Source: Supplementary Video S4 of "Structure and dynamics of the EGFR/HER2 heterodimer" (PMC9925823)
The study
The authors combine cryo-EM structures of the receptors EGFR and HER2 with live-cell imaging of the endogenous receptors at the plasma membrane of human breast cancer cells, with and without the EGFR ligand EGF.

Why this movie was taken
It is part of the single-molecule tracking of each receptor. The cells are SK-BR-3, a line with very high HER2 expression, genome-edited so that endogenous HER2 carries a HaloTag. Only a random subset of the tagged receptors is labelled, with the dye JFX650-HaloTag ligand, and imaged by TIRF microscopy, which shows the membrane near the coverslip. Bright spots on the left are labelled HER2-Halo. Top row: no EGF (-EGF); bottom row: EGF at 100 ng/mL (+EGF). Right panels: trajectories from automatic detection and tracking of the spots; the meaning of the track colours is not stated. Exposure 30 ms per frame; the printed clock runs from 0 to 4500 ms. No scale bar is visible in the frames supplied.

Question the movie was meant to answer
How do individual HER2 molecules move at the plasma membrane of these cells, and does their movement differ or not between cells without and with EGF?

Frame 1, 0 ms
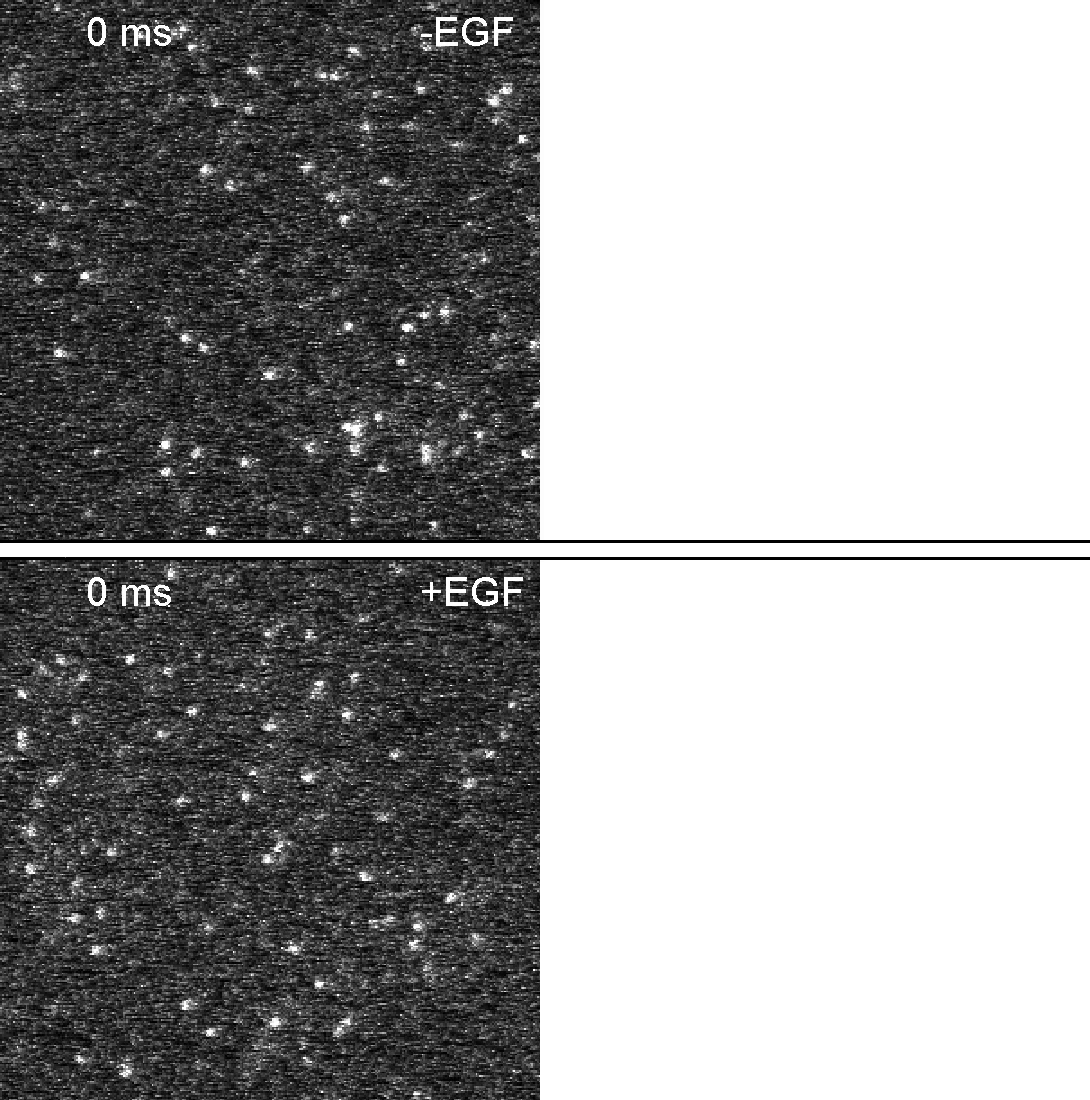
HER2 is a single-pass receptor tyrosine kinase that drifts in the plasma membrane and signals by pairing with another receptor, which brings the two kinase domains together. No ligand is known to bind it directly; from other work, its extracellular region is already extended, ready to dimerize. EGF therefore reaches HER2 only through EGFR, which opens on binding EGF and can pair with HER2 or with another EGFR. SK-BR-3 cells make far more HER2 than EGFR, so even saturating EGF might engage only a minority of HER2. The experiment asks whether that pairing, or trapping in signalling or endocytic assemblies, alters HER2's lateral motion.

At this first instant, labelled HER2 lies scattered across the basal membrane as separate spots, at roughly similar density with and without EGF. Each spot probably reports one or a few labelled molecules, with many unlabelled receptors unseen around it. Most stand alone; a few brighter groups, notably in the cell without EGF, could be receptor clusters, chance neighbours closer than the optical resolution, or membrane folds. EGF has not visibly gathered HER2 into large patches. The trajectory panels are still empty, so mobility cannot yet be judged.

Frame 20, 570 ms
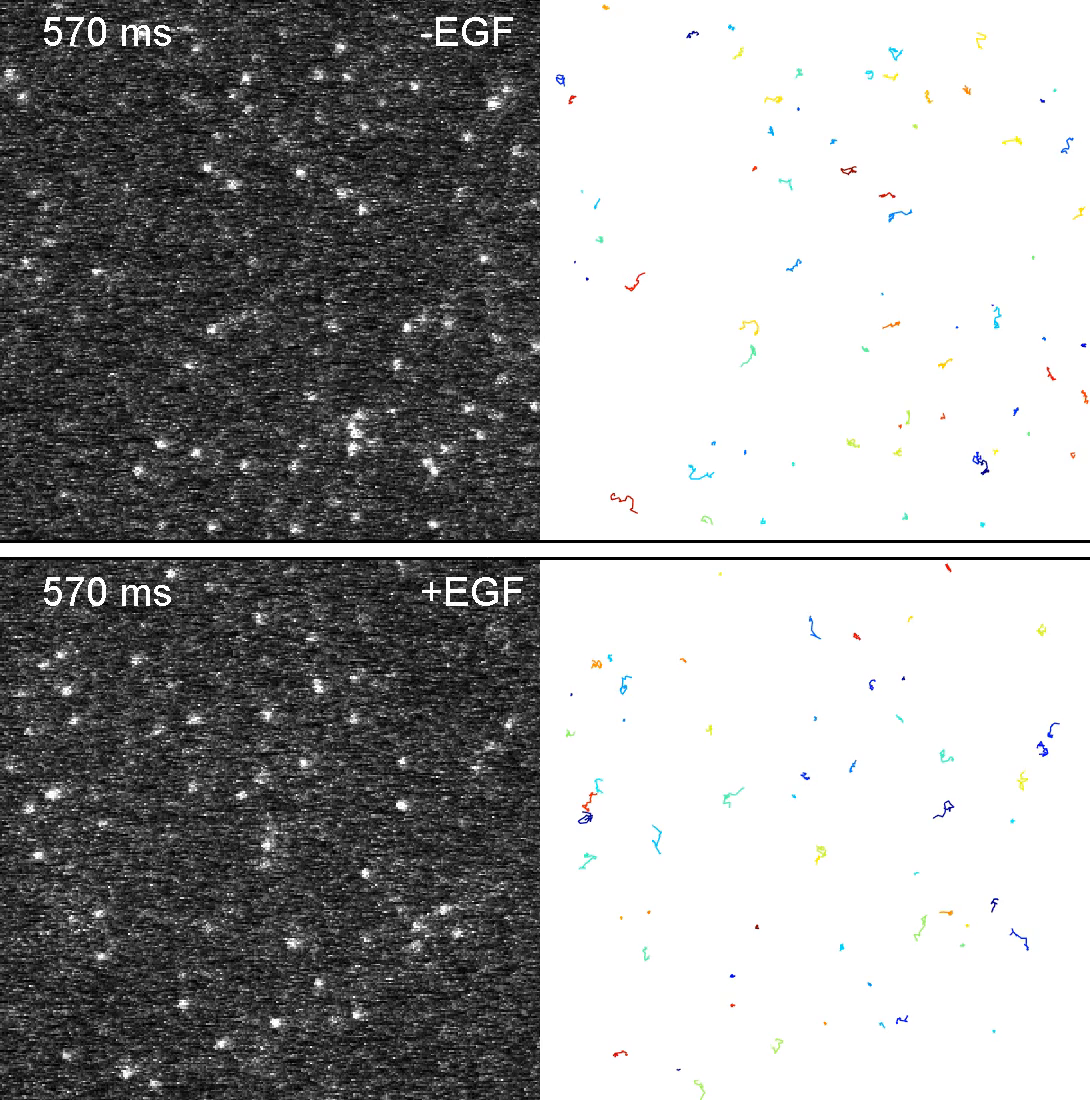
HER2 is diffusing laterally in both cells, and individual receptors differ widely in how far they go. In roughly half a second some wander along crooked paths with frequent turns, as expected for thermal motion in a crowded bilayer. Others leave only a compact knot or dot, and several stay almost in place throughout, with or without EGF. Slow HER2 therefore does not require EGF. Cortical actin barriers, large receptor complexes or endocytic pits could each hold a receptor back, but the tracks cannot separate these. Some tiny tracks may also simply have just begun or ended early, by bleaching or missed detection.

The brightest group in the cell without EGF stays in the same neighbourhood while its internal pattern shifts, which makes a brief chance encounter less likely; a local trap or membrane fold remains possible. By eye, EGF causes no obvious slowing or immobilization, consistent with most HER2 remaining unengaged by EGFR, though these tracks are too short to exclude a modest effect.

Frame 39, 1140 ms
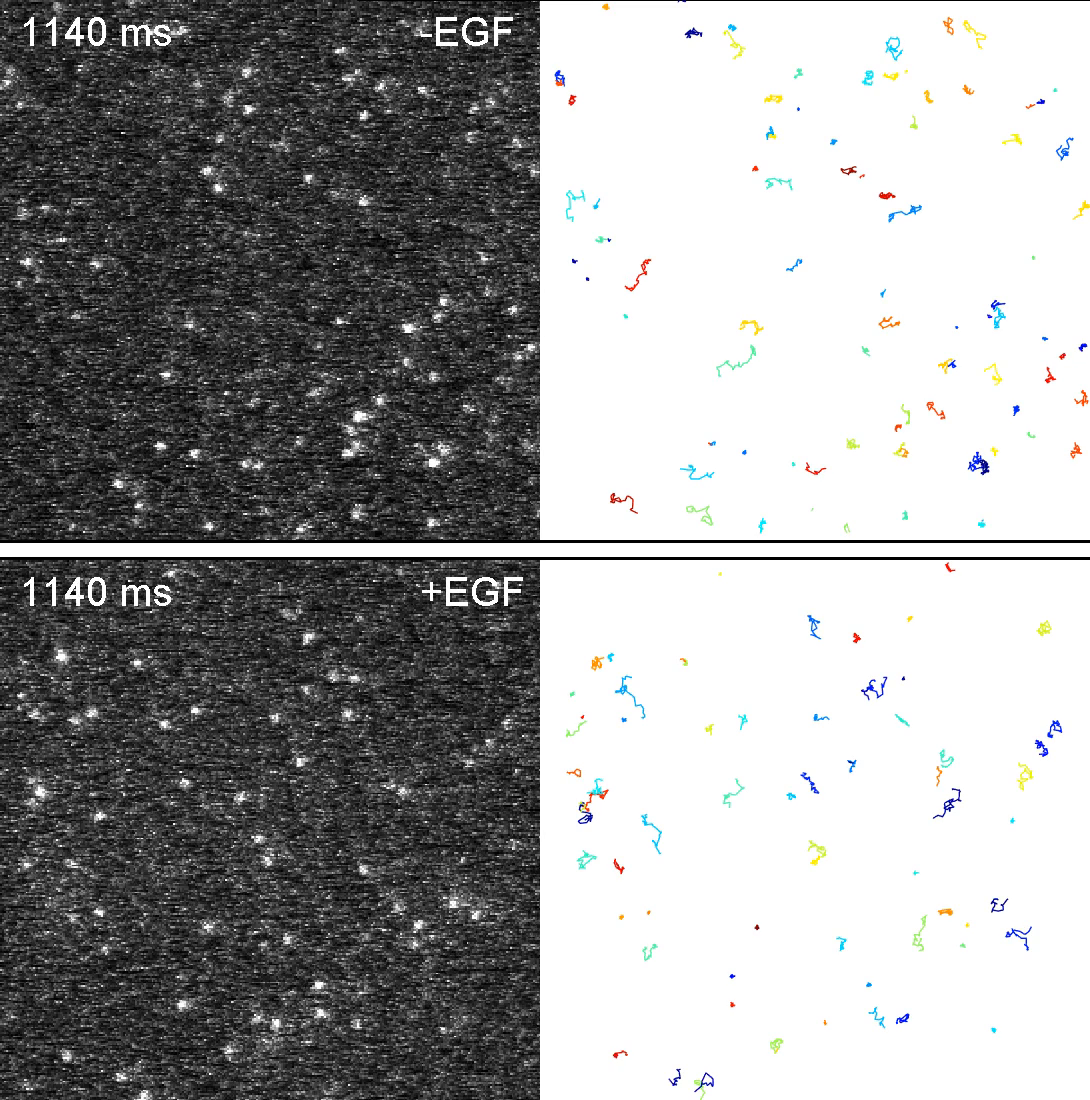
HER2 keeps diffusing, and the extra half second begins to separate receptors that explore from those that are held. Some tracks reach into new membrane, such as one crooked path lengthening near the middle of the cell without EGF and another in the upper part of the EGF-treated cell. Others fold back repeatedly and grow denser without spreading, most clearly at a bright spot close to the persistent group in the untreated cell. Free diffusion should widen the explored area with time, so this suggests local confinement, probably by cortical actin, a pit or a receptor assembly.

The persistent group survives while its spots rearrange, favouring a retentive region or fold over a rigid aggregate. Many dot-like tracks have not grown at all, yet most of those sites still hold a spot: 22 of 28 without EGF and 15 of 23 with it. They therefore mark mostly receptors that are held rather than receptors that were lost, although dye stuck to the glass would look the same. Only a few of these sites have emptied. New tracks appear in both cells. Mobile and held HER2 still coexist with and without EGF, with no obvious shift between them.

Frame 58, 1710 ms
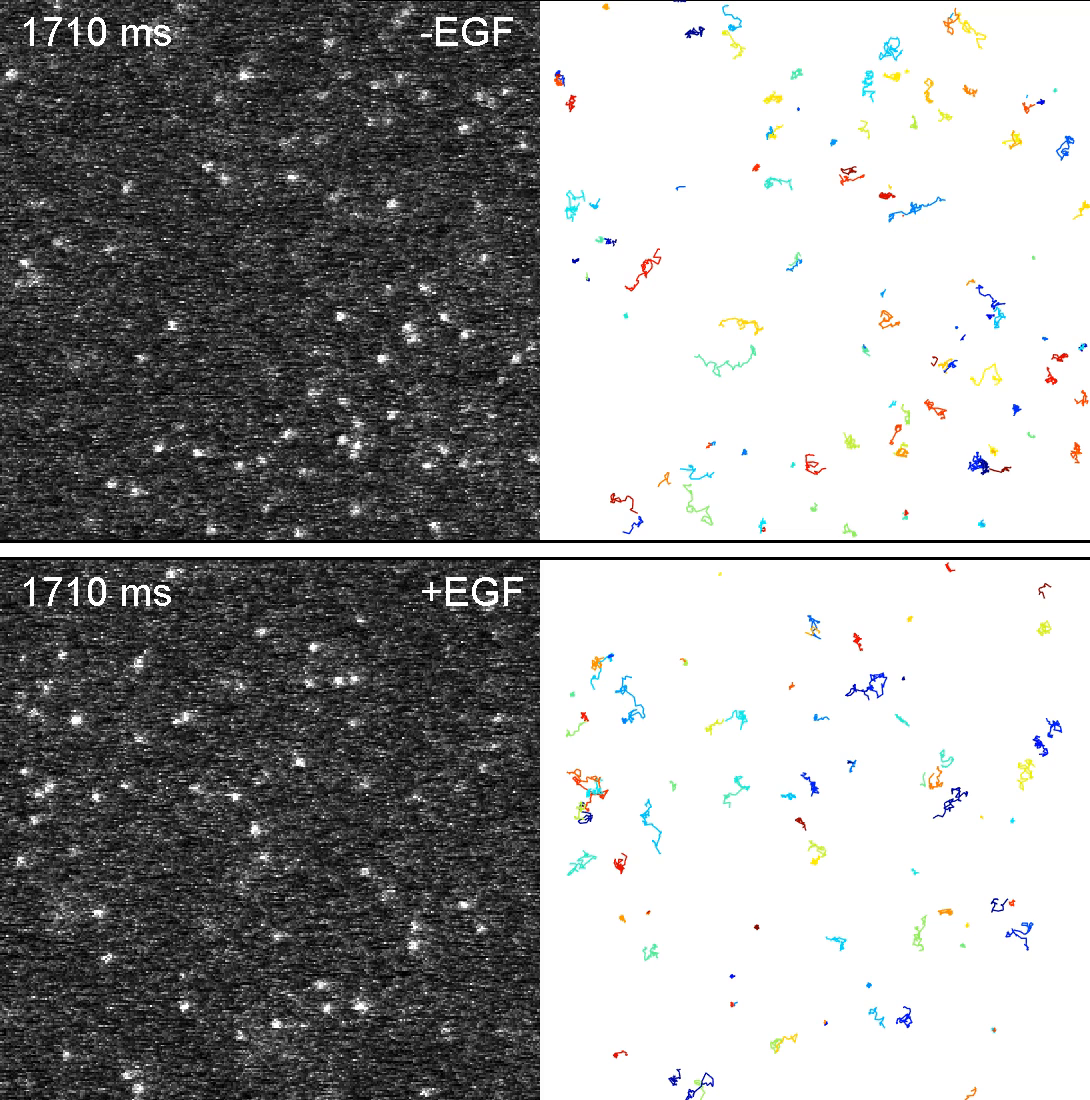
HER2 continues to explore the membrane in both cells, and receptors that looked gathered are proving to be separately mobile. In the untreated cell, the bright persistent group loosens into several dimmer spots, some still close together. That weakens my earlier case for a retentive region or fold; loosely associated or merely neighbouring receptors now fit at least as well. The bright spot beside it also resolves into separate spots, and a new track leads out from its dense knot. Probably at least two labelled molecules had overlapped there and one moved off, so that knot was not clean evidence of one confined receptor, though a passing neighbour is possible.

Elsewhere, receptors enter new membrane, including a fairly straight run in the untreated cell and a wandering path that widens near the top of the EGF-treated cell. Compact tracks persist in both, so EGF still produces no visible general slowing of HER2.

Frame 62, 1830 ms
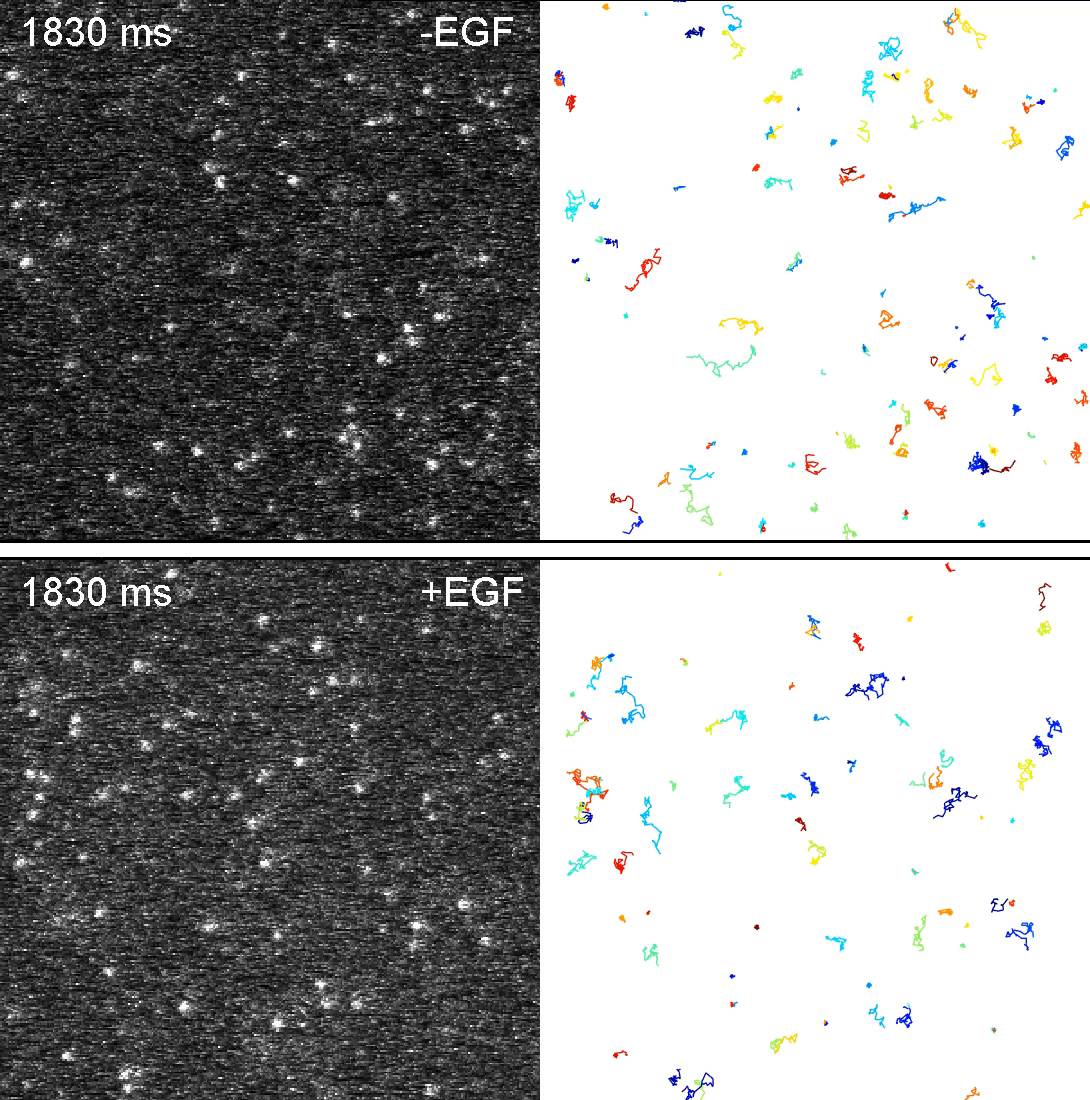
HER2 makes only small steps in this 120 ms interval, but one event in the EGF-treated cell is informative. A bright spot near one side of the upper membrane lengthens and then resolves into two dimmer neighbours. Probably two labelled receptors lay closer than the optical limit and drifted apart. They could have been leaving a HER2 homodimer or looser cluster, or simply passing each other; one separation cannot tell these apart, nor connect it to EGF. Similar separations were seen without EGF.

In the untreated cell, the receptor track leading away from the dense knot lengthens slightly, supporting a separate molecule moving off, and the long arced path gains new membrane at its tip. With EGF, a receptor near the upper edge also extends its path clearly. Most other tracks barely change, which over so few frames does not show confinement. Receptors still advance under both conditions, so EGF produces no visible general arrest.

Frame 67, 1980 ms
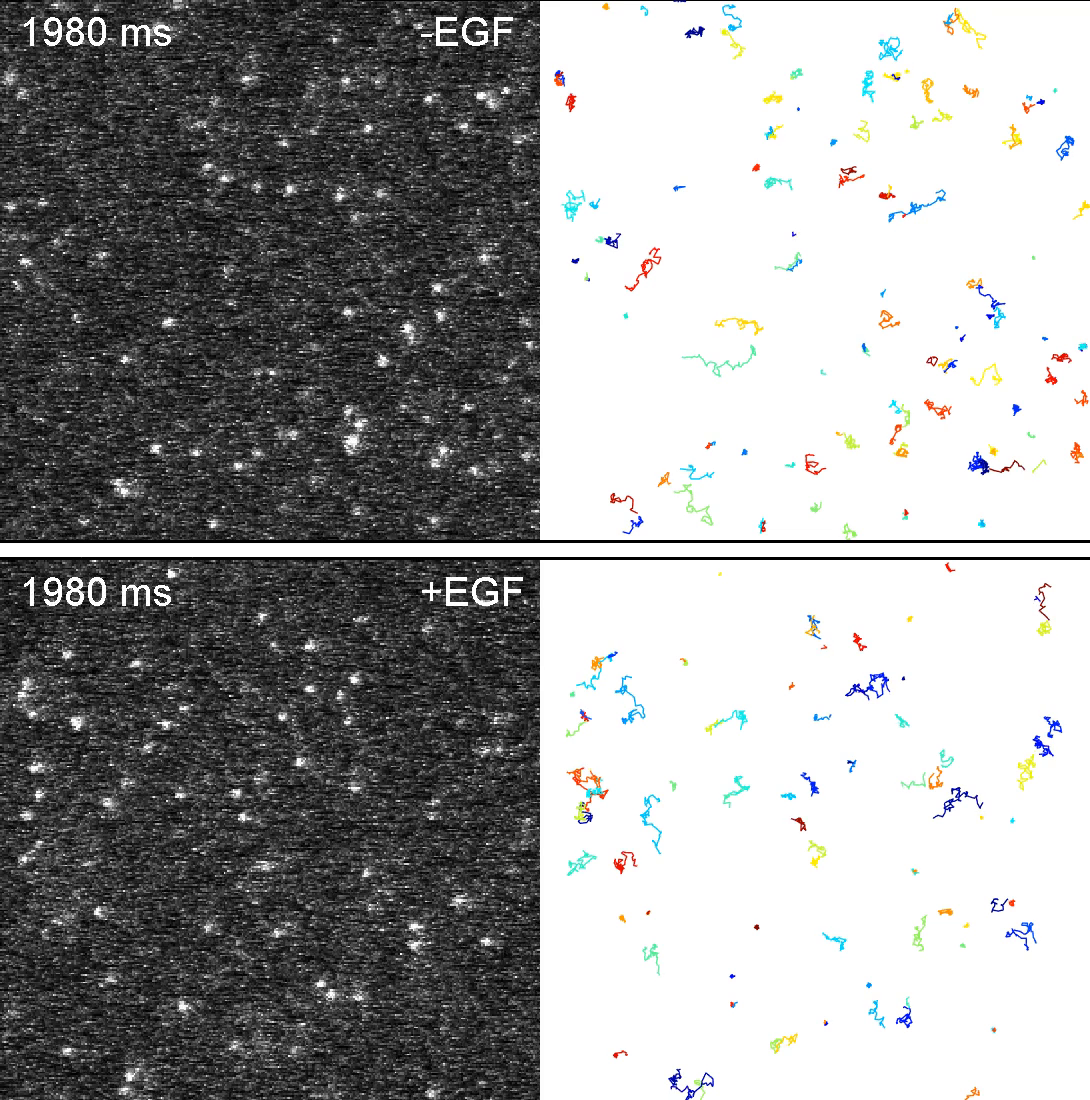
HER2 molecules are meeting as well as parting. In the untreated cell, two neighbouring receptors near the lower edge close their gap over 150 ms and end as one unresolved bright patch. A second pair, roughly midway up, also becomes hard to separate, and the loosened group draws into a brighter core. Since this happens without EGF, it needs no added ligand. At this receptor density, chance encounters are expected, while brief HER2 homodimers or a shared membrane compartment are possible. Overlap within the optical limit does not prove binding.

With EGF, the two neighbours that had just separated now appear as one bright spot again. That weakens my earlier picture of receptors drifting apart: they probably stayed close, with the gap fluctuating around the optical limit.

Meanwhile the receptor leaving the dense knot and the one on the long arc move farther without EGF, and a receptor near the lower edge advances with EGF. Mobility still shows no obvious EGF effect.

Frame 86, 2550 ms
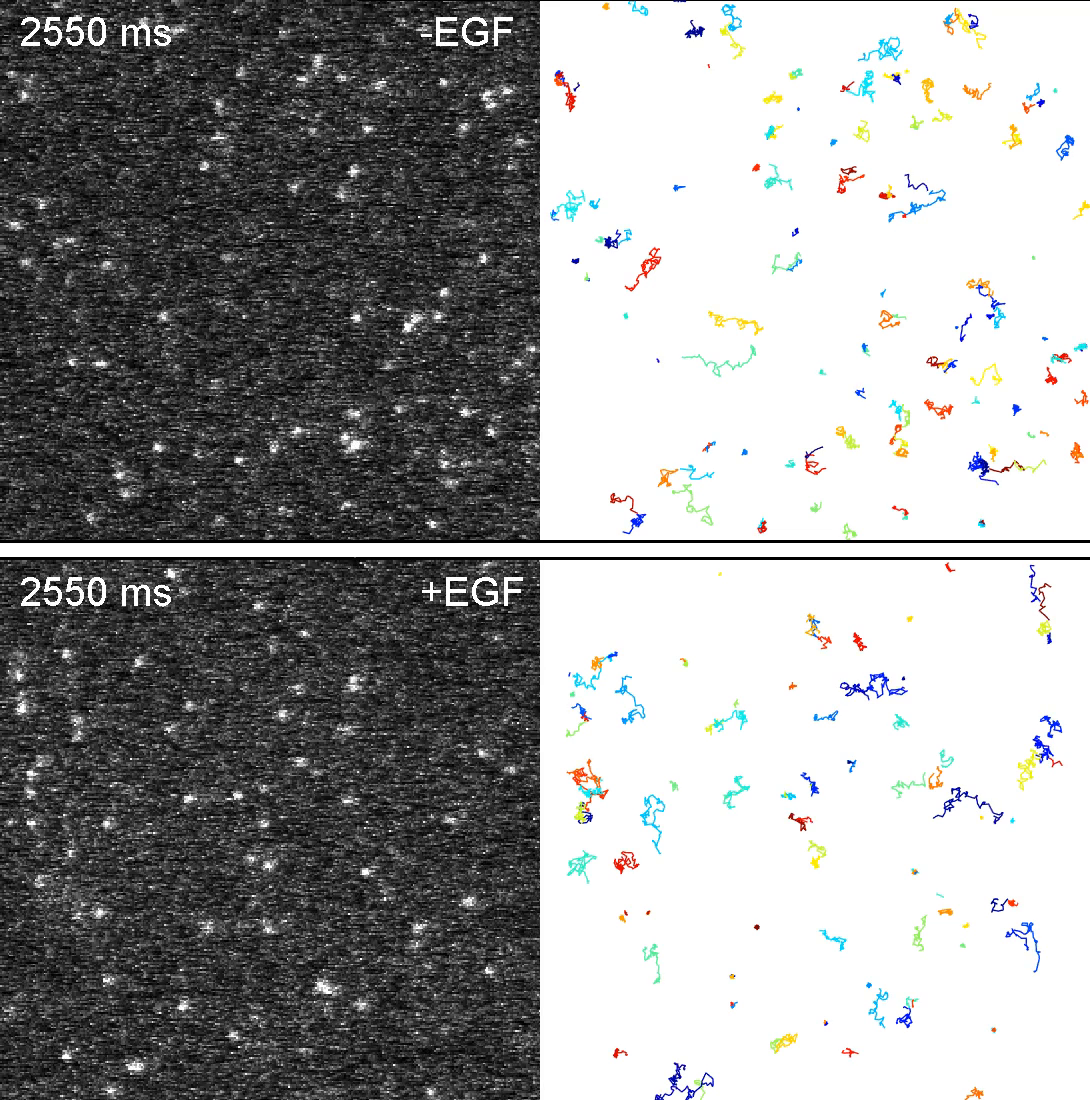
HER2 neighbours part without dispersing in both cells. Without EGF, the two receptors that met near the lower edge blur together for roughly 150 ms and are apart again by about 210 ms. They then remain neighbours at a nearly steady gap: the lower one hardly moves while the other shifts around it. With EGF, the close pair in the upper membrane is mostly resolvable as two spots, and again one receptor keeps its place while its partner moves nearby. This supports my revised view that they stay together. In each case one receptor is probably held, by actin, a pit or an assembly, and a more mobile one stays close by, so this pattern needs no added ligand.

A new meeting also begins low in the EGF-treated cell: a mobile receptor closes on a stationary one and overlaps it by about 2490 ms, brightening the spot.

Diffusion continues alongside. With EGF, one receptor on the right side makes a fairly straight run into new membrane, while others fold back and fill compact patches. Without EGF, another track leads out of the dense knot, strengthening the case for several molecules there. The long arc no longer grows, so its track has probably ended. EGF still causes no evident general slowing.

